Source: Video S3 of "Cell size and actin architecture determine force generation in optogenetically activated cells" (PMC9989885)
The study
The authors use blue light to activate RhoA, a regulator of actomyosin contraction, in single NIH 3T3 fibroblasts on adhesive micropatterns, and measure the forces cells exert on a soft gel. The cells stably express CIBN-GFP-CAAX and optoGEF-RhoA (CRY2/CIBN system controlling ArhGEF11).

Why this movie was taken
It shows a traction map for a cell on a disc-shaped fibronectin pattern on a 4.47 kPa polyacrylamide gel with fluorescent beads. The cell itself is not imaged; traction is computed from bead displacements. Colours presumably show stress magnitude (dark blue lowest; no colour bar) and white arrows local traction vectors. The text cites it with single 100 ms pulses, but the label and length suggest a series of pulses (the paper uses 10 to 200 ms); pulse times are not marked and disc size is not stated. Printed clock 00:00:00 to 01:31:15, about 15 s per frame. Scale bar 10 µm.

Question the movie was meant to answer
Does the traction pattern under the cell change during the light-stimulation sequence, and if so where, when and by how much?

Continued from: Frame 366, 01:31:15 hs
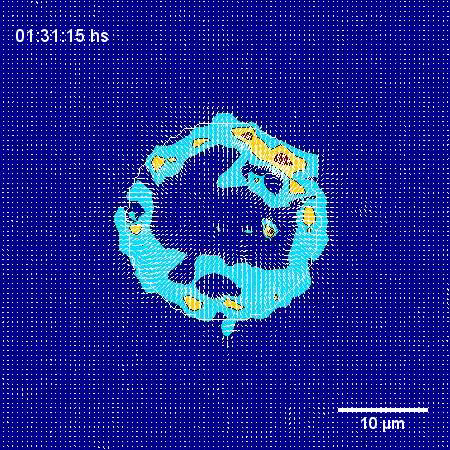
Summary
The fibroblast pulls inward on its gel through adhesions around the disc edge, where actin bundles tensioned by myosin II probably end. At rest this gives a loaded ring about 23 µm across with a weakly stressed centre, and load shifts slowly between sites around it. Blue light should recruit ArhGEF11 to the membrane, activate RhoA and, through ROCK and formins, raise contractility. "LIGHT ON" marks six stimulations, at 10:00, 20:15, 30:30, 45:45, 01:01:00 and 01:16:15. After each, traction rises one frame after the label first appears, spreading inward and, in the larger responses, strengthening mainly on the upper edge and opposing lower-left side. The first response is modest, the second a little larger and the last three the largest. The larger contractions hold for a minute or more, then fall over minutes, quickly at first and then slowly. This fits RhoA shutting off, followed by slower myosin and stress-fibre relaxation. By 01:31:15 the cell is near resting tension, its ring diameter almost unchanged.

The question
Largely answered, except in absolute units. Where: inward from the rim, most on the upper edge, its junction with the most loaded flank, and the opposing lower-left side. When: within 15 s of the first labelled frame at all six pulses (10:15, 20:30, 30:45, 46:00, 01:01:15, 01:16:30). Half of each rise in loaded area is gone 1.5 to 3.5 min after the label starts, and nine-tenths in about 3.5 to 5.5 min for the first five and over 9 min for the sixth. How much: the area above the first displayed stress step rises by about 25, 36, 54, 76, 76 and 82% over the preceding baseline, and the long force axis drawn in the matching force movie by about 19, 29, 46, 72, 49 and 79%. There is no stress scale, the palette rescales, and tracking failures distort the peaks, so these are not forces or energies. Six rises locked to light make chance unlikely, but one cell without a control lacking optoGEF-RhoA cannot prove that RhoA is the cause.

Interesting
1. The cell contracts along a recurring axis, upper edge to lower-left, although the disc is symmetric. In the matching force movie the long force axis is already about 1.3 to 1.5 times the short one at rest and up to 1.8 times after the later pulses, with little rotation, so light mostly amplifies a built-in polarity. Aligned stress fibres would explain this; uneven light would not explain the resting axis. Fairly sure of the pattern, less of its cause. Test: image actin and adhesions, then rotate the illumination or sample.

2. The cell's responses are graded but its resting level is not raised: the baseline loaded area drifts from about 245 to 200 µm² before the six pulses. Other fibroblasts also return to their original strain energy after RhoA activation [PMC5477492]. Longer pulses may explain the larger responses, although the cell could also become more responsive. Fairly sure of the grading and the return. Test: repeat equal pulses, then deliver the sequence in reverse order, while imaging a RhoA biosensor.

3. The cell's traction spreads inward during strong contractions. Inner adhesions may become loaded, or large bead displacements may defeat tracking; small inward extensions near pits late in the movie, without a pulse, favour caution. Low confidence. Test: image paxillin or vinculin with the beads, reanalyse raw bead images with another tracking method, and repeat in cells lacking optoGEF-RhoA.

